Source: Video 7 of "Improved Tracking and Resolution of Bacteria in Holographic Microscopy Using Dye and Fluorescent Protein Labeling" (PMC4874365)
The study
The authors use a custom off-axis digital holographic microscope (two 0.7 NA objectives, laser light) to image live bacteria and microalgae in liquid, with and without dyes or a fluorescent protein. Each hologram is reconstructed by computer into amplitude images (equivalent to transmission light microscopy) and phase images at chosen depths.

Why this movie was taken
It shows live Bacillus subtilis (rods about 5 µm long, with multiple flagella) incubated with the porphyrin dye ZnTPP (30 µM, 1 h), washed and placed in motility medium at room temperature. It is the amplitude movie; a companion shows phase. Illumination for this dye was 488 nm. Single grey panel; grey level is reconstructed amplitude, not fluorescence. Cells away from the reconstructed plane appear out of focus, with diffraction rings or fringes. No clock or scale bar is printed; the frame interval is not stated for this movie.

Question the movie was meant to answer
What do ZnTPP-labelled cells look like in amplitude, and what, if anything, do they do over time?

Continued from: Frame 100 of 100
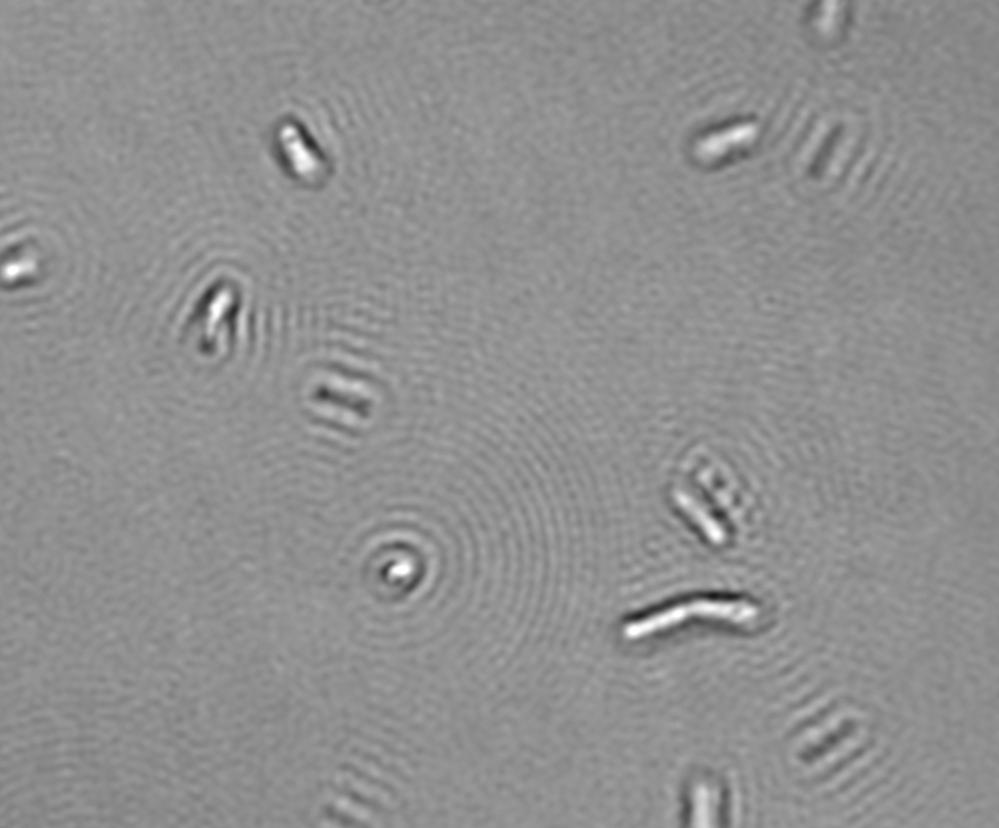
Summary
*Bacillus subtilis* swims by turning flagella with motors driven by the ion gradient across its membrane. Labelled cells were already swimming by frame 11 and still were at frame 100, so many kept that gradient and working motors. Short rods ran along their axes, sometimes several body lengths (frames 36, 95), or curved (frames 41, 81). Others tipped end-on, appearing as rings (frame 83), and later lay down as intact rods. One run-pause-run by frame 95, with a turn of roughly 100 degrees, is the best tumble candidate.

A long curved cell advanced about a body length per roughly ten-frame cycle of bowed and S-shaped views (frames 16–52), its axis swinging about 65 degrees each way, probably wobble of a bent body rolling against its flagella; it left by frame 65. Two other long cells did not visibly propel themselves: a stiffly bent rod, and a cell first seen at the field edge that later became the larger defocused rod. Once both were in view they drifted by similar amounts in the same direction, probably in slow flow, while turning and tilting. Cells came and went, so few were followed for long. None visibly lysed. About a quarter of the frames exactly repeat the one before and frame timing is unstated, so no speeds can be given.

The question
The movie answers this partly. In amplitude, labelled cells near focus are smooth rods with bright interiors and dark edges (frames 1, 36, 100). Cells at other depths show dark cores and fringes (frames 36, 100), and upright cells show rings (frame 83). Over time they swim, turn, roll and change depth, and the cells that can be followed keep intact outlines (frames 11–100). The fastest runs still covered more than a body length per new image near the end, as at the start, so no gross slowing is seen.

It does not show what the dye contributes. Without unlabelled cells, the bright interiors could come from refraction alone, and ZnTPP cannot be located. Mild slowing or light damage also remains possible, because swimmers are continually replaced and no dark control is shown.

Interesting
1. The bent rod, about twice as long as short swimmers, and the larger cell show no clear propulsion while short neighbours swim (frames 24–100). The bent rod's break at mid-length persists, and its bend comes and goes on one side without its tips spreading, so it is probably a stiff bent pair rocking rather than a floppy hinge. In other work, *B. subtilis* has a sessile chained state and a separated, motile state controlled by SigD (PMC13277317), so these could be unseparated cells. Length alone does not decide it, since two equally long cells swam away. Dye damage is an alternative. Confidence is low. A membrane stain for septa and a *hag* promoter reporter would test this.

2. The long curved cell's cycle looks like wobble of a three-dimensionally bent body (frames 16–52), known in simulations when the flagellar bundle is inclined to the body (PMC7940165). Confidence is moderate for wobble but low for its rate, because each cycle holds only about seven distinct images and a faster roll could be undersampled. Faster recording with labelled flagella could compare body and bundle rotation.

3. Some short rods curve tightly or stand upright almost in place (frames 65, 81, 83), perhaps through surface drag, off-axis bundles or tumbles. Confidence in any one cause is low. Refocusing the holograms would give each cell's distance from the walls, and a mutant locked in smooth swimming would show which turns need tumbling.

